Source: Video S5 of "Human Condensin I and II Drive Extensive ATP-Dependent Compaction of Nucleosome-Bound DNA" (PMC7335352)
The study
The authors purify human condensin I and II, five-subunit SMC complexes, and use single-molecule fluorescence imaging to examine what they do to DNA. No cells are filmed.

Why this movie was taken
One λ-DNA molecule (48,502 bp) is biotinylated at both ends and tethered to a lipid bilayer in a flow cell. Both anchors are held at a chromium barrier, in adjacent wells, and buffer flow stretches the DNA into a U; the anchored ends are probably at the top. The DNA is stained with YOYO1 and imaged by TIRF; the condensin is unlabelled, so only DNA is seen. Colours appear to be a false-colour intensity scale (blue low, red high; no key is shown). Single panel. The assay is run at 37°C with 4 mM ATP. Pixels are 0.267 µm; scale bar 1 µm. The last frame is stamped 1540 sec; the first shows no clock.

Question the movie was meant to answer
Does the shape or brightness distribution of the U-shaped DNA change over time with condensin, and how do its two arms compare?

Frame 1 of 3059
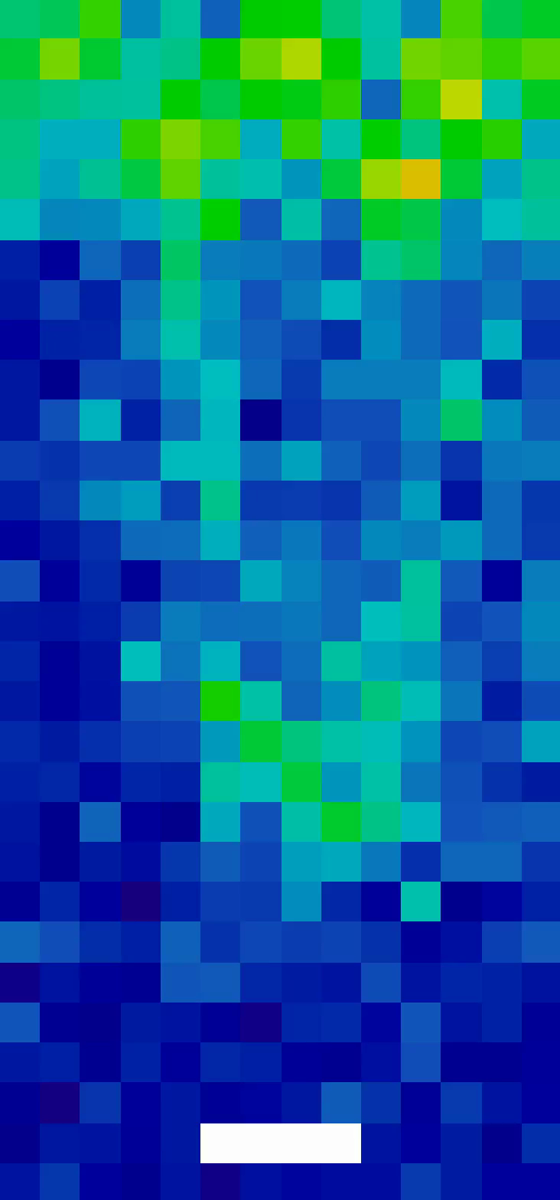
A single λ-DNA molecule, 48.5 kb and about 16.5 µm in contour length, is held by both biotinylated ends on a fluid lipid bilayer while buffer flow draws it into a U. Each arm carries the drag of the DNA downstream, so tension should be highest near the anchors and lowest at the bend. Condensin, if bound, is unlabelled; YOYO1 reports only where DNA lies and how densely it is packed. In other single-molecule work, condensin uses ATP to reel DNA into loops, an activity that stalls under small tension. The experiment asks whether this happens here, which would gather DNA into a dense cluster and shorten the U, and whether one arm or both supply the DNA.

At this moment the DNA is extended, with no dominant compact cluster. Two faint arms run from the bright band, probably the barrier and anchor region, and meet about 4 µm downstream. The visible path, roughly 9–10 µm, is well short of the contour length, so the DNA probably has slack that a motor could reel in. The left arm is the more continuous, the right patchier, and signal is somewhat stronger around the bend, as expected for relaxed, low-tension DNA. Early compaction there cannot be excluded, since thermal motion and noise blur single frames.

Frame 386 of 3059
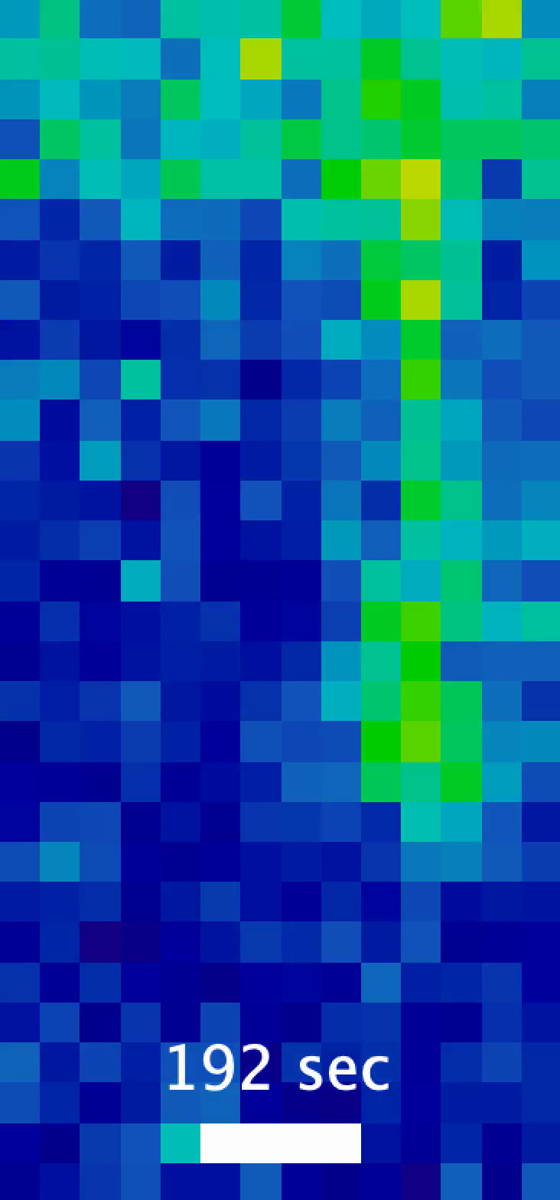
The DNA loses its open U in what is probably its first condensin event. Through 42 sec two equally bright arms stay about 1.4 µm apart. At 44–48 sec a dense YOYO1 cluster forms at the bend, and at 54 sec it fills nearly 2 µm. The point where the arms join climbs about 2.5 µm toward the barrier in some 20 sec, leaving one stem below a short fork by 60–66 sec. With both arms feeding in, that is very roughly 1 kb/s, similar to condensin loop extrusion in other work (PMC7793625), so the stem may be the two sides of an extruded loop. The junction stays midway between the arms' bases, so both probably shorten alike. Bridges zipping the arms together would look similar. Anchors drifting together fit less well, since the fork's tops stay apart while the junction climbs.

Near 146 sec the stem jumps sideways about 0.6 µm within 4 sec, lining up with the right arm's base. The left end may have slid across or let go, with loops or bridges keeping the DNA from stretching farther; a stage shift is not excluded. At 172–174 sec the bend snaps in to about 2.5 µm from the barrier as one dense cluster, then pays out to about 4 µm by 178–180 sec. So brief a contraction could be passive recoil as easily as a loop that slipped.

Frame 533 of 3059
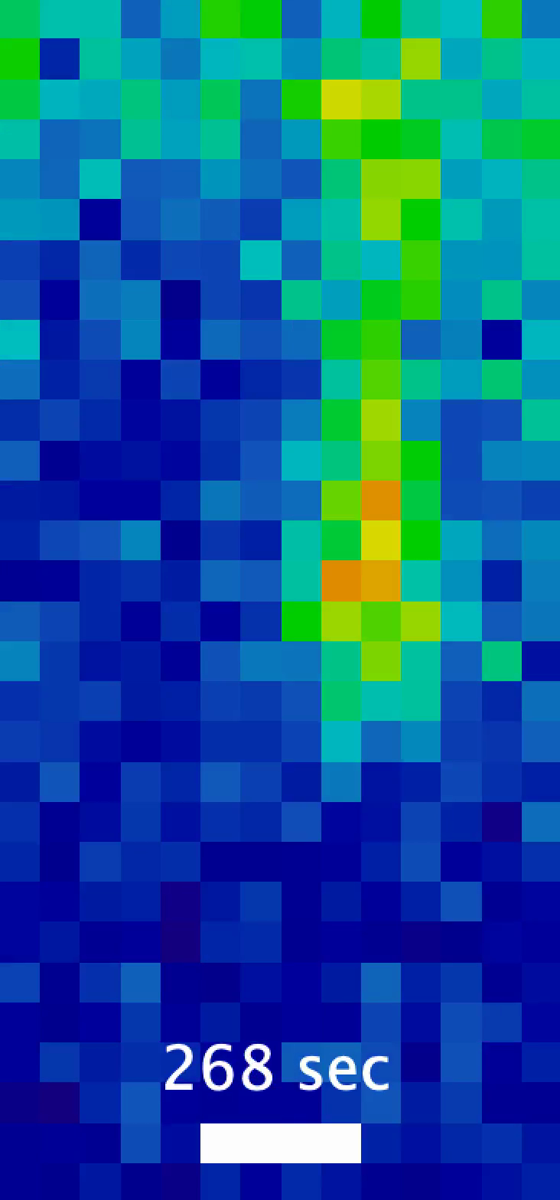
The DNA keeps gathering signal near its bend and losing it again, so compaction has not begun to hold. The downstream stem is dense at 202, 222, 232, 240, 248, 254 and 268 sec but weak between, at 226–228, 234 and 262 sec. No dense state lasts more than a few seconds. At 232 and 268 sec the denser tip comes with a bend drawn in by roughly 0.5 µm, and the stem is back near 4 µm at 234–238 sec after the first of these. The two arms stay together as one stem throughout.

Condensin reeling or bridging slack where tension is lowest could gather DNA this way and then slip under drag. Recoil of a slack, flow-stretched chain is at least as likely, because the dense state comes and goes in seconds and its position shifts along the stem. The bend moving closer to and farther from the surface in the TIRF field would add to the flicker. Proof of compaction needs a dense region and a shortened stem that both persist. Which arm supplies DNA cannot be read while they are superimposed.

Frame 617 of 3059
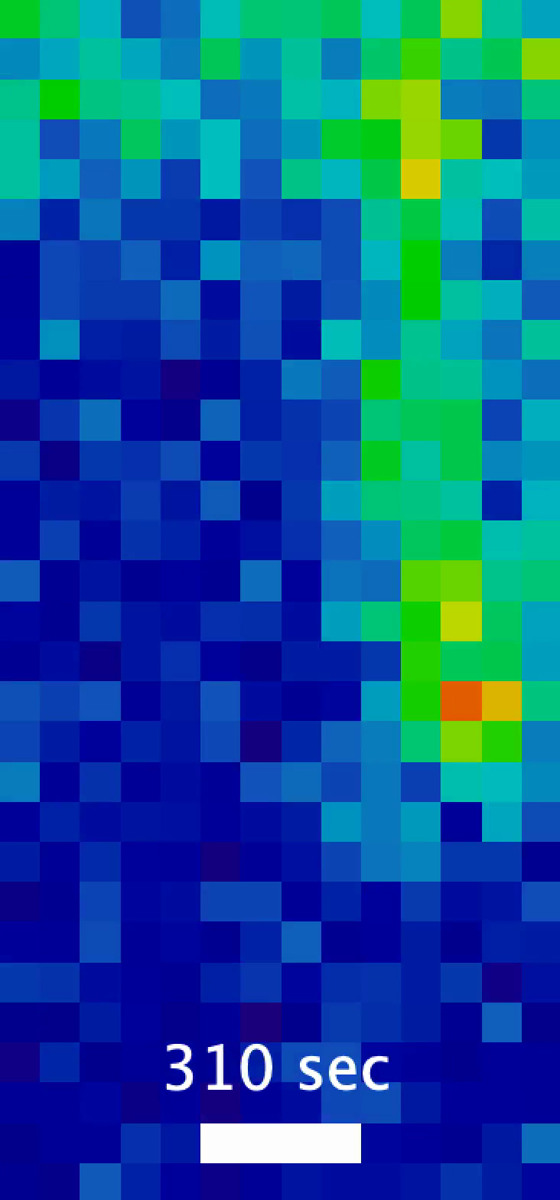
The DNA has not compacted progressively. The stem paid back out, its downstream end moving about 0.5 µm farther from the barrier by 274–280 sec, so the shortening I took as probable early compaction at 268 sec was not sustained.

The densest YOYO1 signal now keeps returning near the bend, at 274, 280, 296 and 310 sec, but it nearly vanishes at 290 and 302 sec. The stem does not brighten or lengthen enough at those moments to account for a cluster that has unpacked. The bend may instead be bobbing away from the surface, out of the TIRF field, or blurring as it moves. A small, weakly held condensin cluster there is possible, since low tension favours reeling or bridging, but slack DNA recoiling in the flow would look much the same.

The arms remain merged as one stem, which has drifted sideways by about 0.5 µm, so their separate contributions still cannot be read.

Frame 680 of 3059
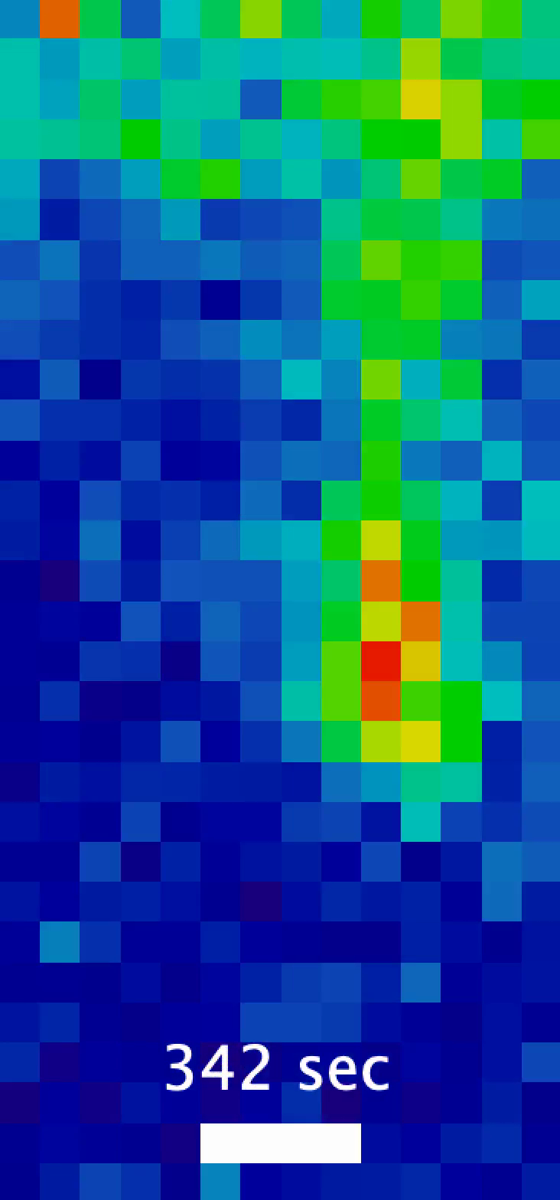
The DNA is gathering more mass into its downstream third, but it is not yet shortening. YOYO1 signal was concentrated at the bend at 310–314 sec, spread along the stem at 320 sec, and dimmed at the bend at 326 sec. It then built up again from 332 to 342 sec, ending as a dense stretch roughly 1.5 µm long, longer than the tight spot at 310 sec. The bend itself has stayed within about 0.5 µm of its earlier distance from the barrier.

Condensin pulling slack together near the low-tension bend could load this region without shortening the stem at first. The dimming at 326 sec, however, argues against a firmly locked cluster, and loose DNA recoiling or moving closer to the surface would look similar. The three brighter samples span only about 10 seconds, no longer than earlier episodes that reversed. The arms remain merged, so which one supplies the DNA is still unreadable.

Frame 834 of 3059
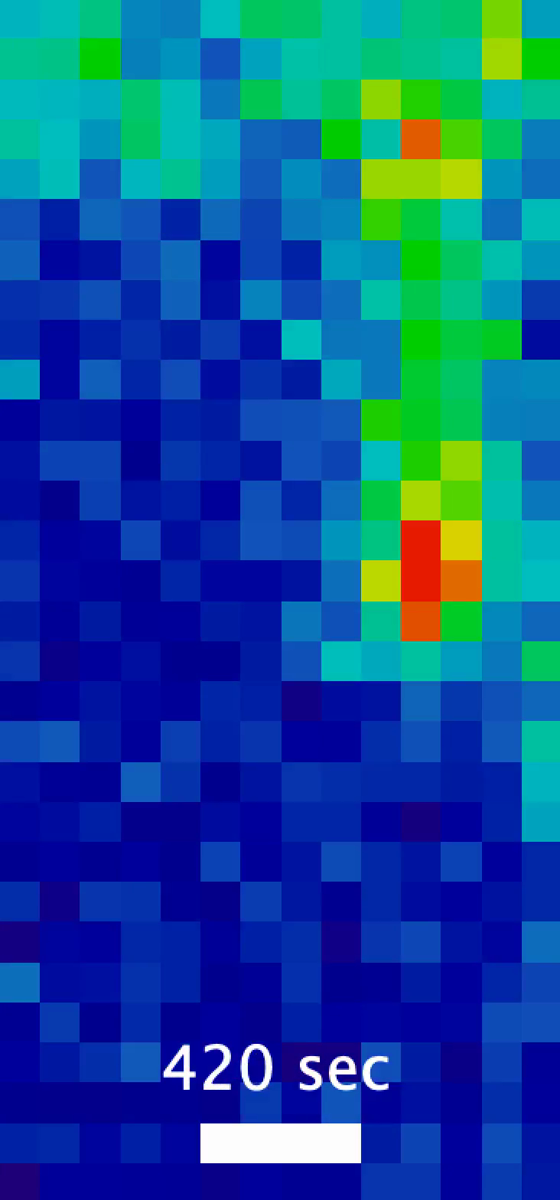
The DNA ends this interval in its shortest state since 342 sec, but it has only just snapped into it. At 418 sec the bend still lies near 4 µm from the barrier; by 420 sec it lies about 3.2 µm away, with dense YOYO1 signal packed into about 0.8 µm just upstream of it. Condensin gathering slack near the low-tension bend could produce this, but a contraction of that size in about 2 seconds is also what passive recoil of slack DNA would look like.

The path there was not a steady build-up. The downstream mass was dense at 356 sec, dim at 368–372 sec, and dense and drawn in to about 3.5 µm at 392 sec, before the bend moved out to more than 4 µm by 398 sec. At 404 sec nearly the whole stem faded, then was bright again by 408 sec. Such whole-stem dimming probably means the DNA lifted away from the TIRF field, so disappearance of the dense region need not mean it unpacked. Faint signal beside the stem is probably neighbouring DNA; the arms' contributions remain unresolved.

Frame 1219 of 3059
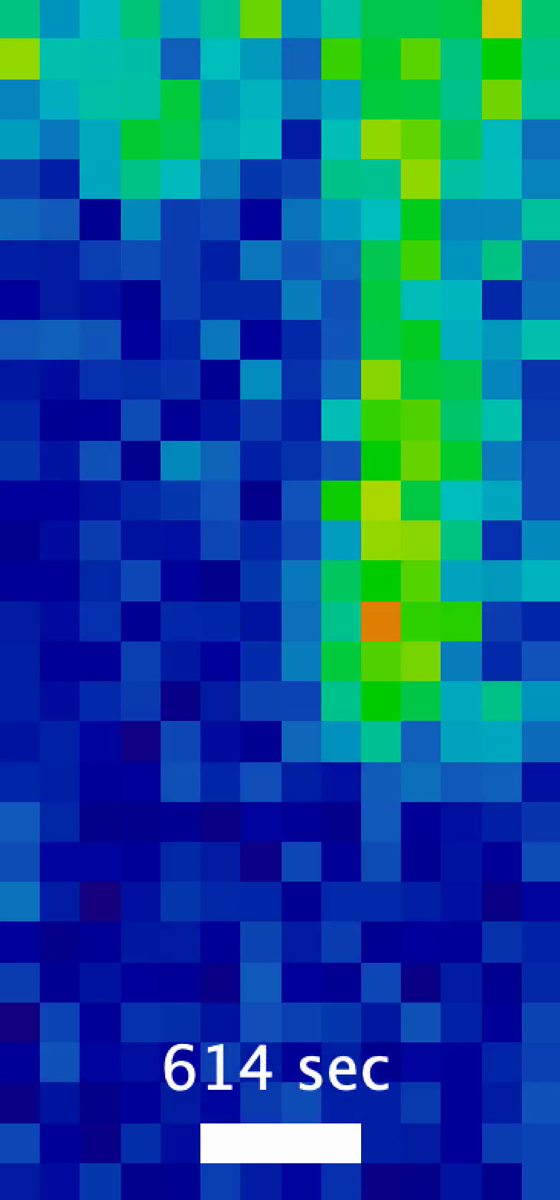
The DNA contracts further for a moment, then lets go. At 424 sec the bend lies about 2.7 µm from the barrier, and the densest YOYO1 signal sits well upstream of it, in the half of the stem nearer the barrier. By 426–430 sec the bend is back at about 3.7 µm with a dense tip, and by 432 sec the whole stem is dim and near 4 µm. Condensin contacts that slipped could do this, but so rapid a return fits passive recoil of slack DNA equally well.

Through 614 sec the DNA then flickers around a steady length. Its bend stays mostly 3.5–4 µm from the barrier, with a brief draw-in to about 3 µm near 520 sec. Dense signal near the bend usually comes and goes within seconds, for example present at 516–522 and 582 sec and weak at 534 and 580 sec; from 558 to 570 sec it lasts about 12 seconds without further shortening. The stem upstream tends to brighten and dim with the bend, so movement through the TIRF field explains part of this. No net compaction is evident by 614 sec. The arms still run as one stem, so their contributions cannot be compared.

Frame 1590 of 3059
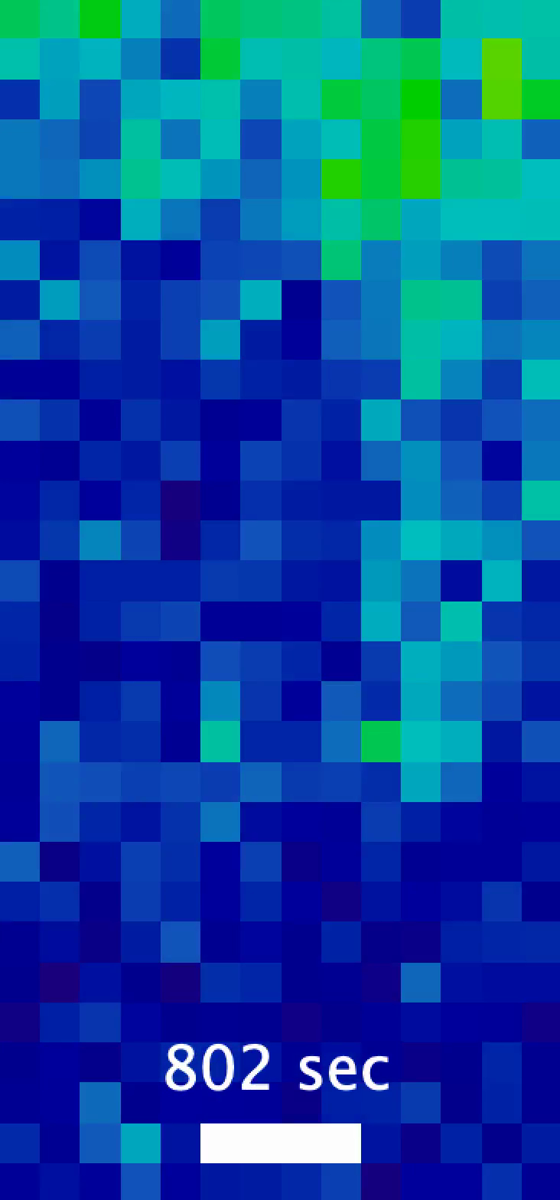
The DNA keeps alternating between a gathered and a paid-out state, without a lasting gain in compaction. At 644 sec YOYO1 signal is concentrated over roughly 1 µm just upstream of the bend. By 678 sec that region has thinned into patches and the stem has lengthened to nearly 4 µm. At 708 sec it is dense again, with the bend drawn in to about 3.3 µm, but the signal is spread more evenly at 738–768 sec. Here extension and density do change together, as expected if slack is gathered and released. Condensin making bridges or loops that slip under flow drag could do this, but so could passive recoil.

At 802 sec the whole stem dims while still reaching about 3.9 µm. DNA lifting out of the TIRF field is one explanation; dye loss or bleaching is another, and brightness returning would argue against it. The missing bright tip therefore does not prove unpacking. Release of an anchor is not supported, since the DNA reaches no farther downstream. The arms still cannot be reliably separated.

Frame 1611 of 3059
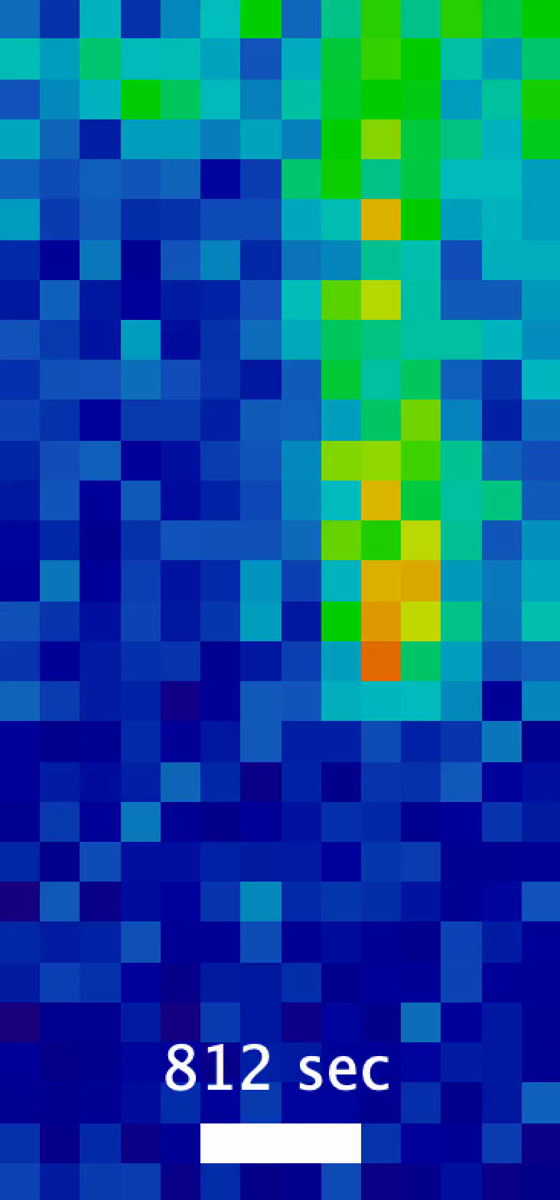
The DNA is drawing in again, and its whole-stem dimming at 802 sec was not lasting dye loss or bleaching. YOYO1 signal returns along the stem within 2 seconds, falls again at 808 sec and is strong at 812 sec, faster than DNA could plausibly lose and regain that much dye. The molecule more likely moves in and out of the TIRF field, though a focus or illumination fluctuation could contribute.

The bend retreats in small steps across bright and dim samples alike, from about 3.9 to 3.4 µm from the barrier. By 812 sec the densest signal fills roughly the last 1 µm of the stem. Shortening and density therefore end together, as expected if condensin gathers low-tension slack by bridging or looping. But a 0.5 µm change over 10 seconds is within earlier reversible swings, so passive recoil remains possible. The stem looks slightly broader, but its two arms still cannot be separated.

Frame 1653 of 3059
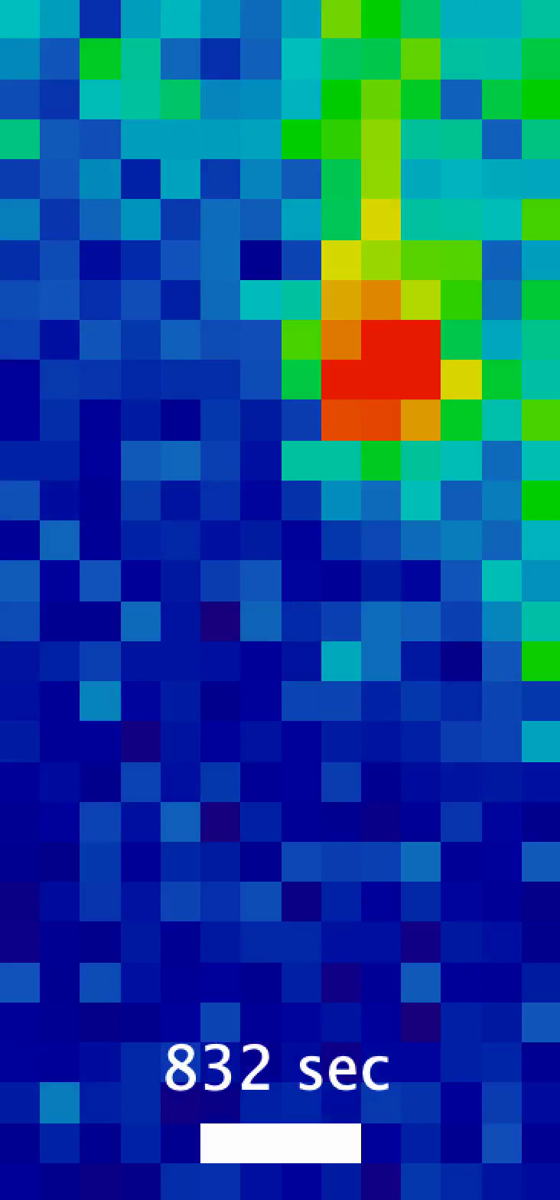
The DNA now collapses toward the barrier, the largest shortening so far. Until 824 sec the bend still lies about 3.7 µm from the barrier, and dense YOYO1 signal comes and goes. It then retreats to about 3.2 µm at 826, 2.4 µm at 830 and 1.8 µm at 832 sec, farther than in the recoils at 174 and 424 sec, which reached about 2.5–2.7 µm and reversed within about 4 seconds. The downstream DNA travels upstream as a cluster that gains signal and, by 832 sec, packs into about 0.8 µm.

If both arms shorten, at least 1.4 kb/s is being gathered, and more if the DNA is slack, which exceeds the roughly 1 kb/s of condensin in other work (PMC7793625). Several complexes acting together, clustered contacts closing at once, or recoil of slack DNA could each explain the excess; the earlier recoils were just as fast, so speed alone does not identify condensin. Loss of flow is less likely, because neighbouring DNA still reaches far downstream. Extruded loops or bridges drawn together would look alike. With the arms merged, their contributions remain unresolved, and whether the cluster holds is untested.

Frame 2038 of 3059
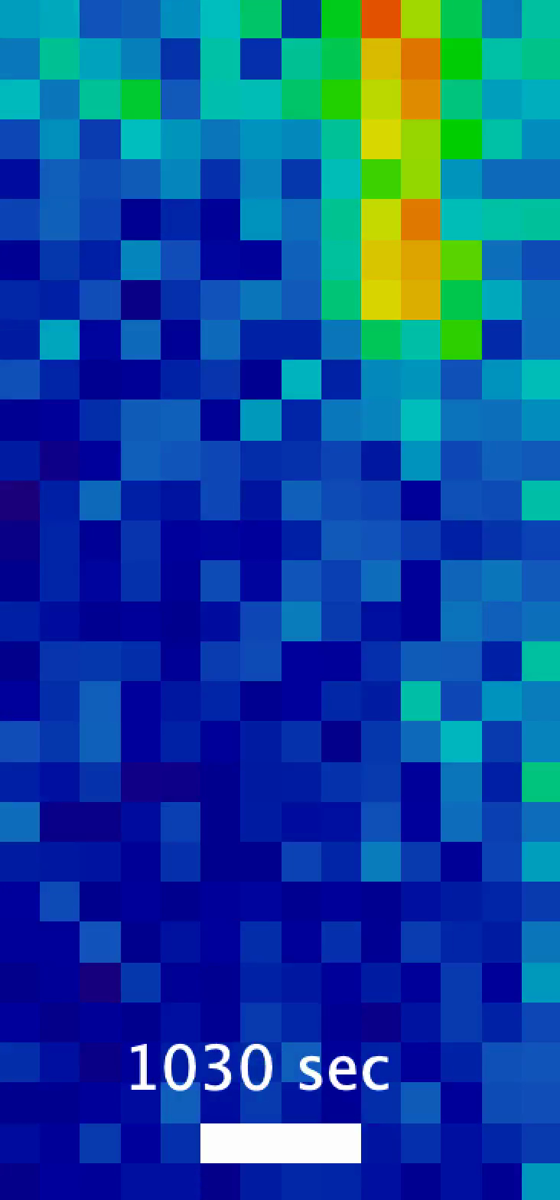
The DNA now stays compact, so the collapse at 824–832 sec was not another swing of a few seconds. The bend comes within about 0.8 µm of the barrier by 838 sec and about 0.5 µm by 866 sec, in one dense cluster, while neighbouring DNA still reaches far downstream, showing that flow is on. It then partly pays out to about 2 µm. Through 1030 sec it swings between that and renewed full compaction, returning to within about 0.6 µm at 914 sec and 0.4 µm at 954–956 sec. Condensin has probably gathered most of the slack into loops or bridges that resist drag, slip and are drawn in again.

When the DNA is partly paid out, YOYO1 signal usually lies in two dense regions, one at or inside the bright barrier band and one at the bend, joined by a thinner stretch. Two compacted regions moving closer and apart, or a condensin-held base near the barrier with a short loop hanging from it, would fit better than one fixed knot. Total signal stays close to its level before the collapse whenever the DNA is partly paid out, so breakage with loss of DNA is not supported. The arms remain merged, so their contributions are still unresolved.

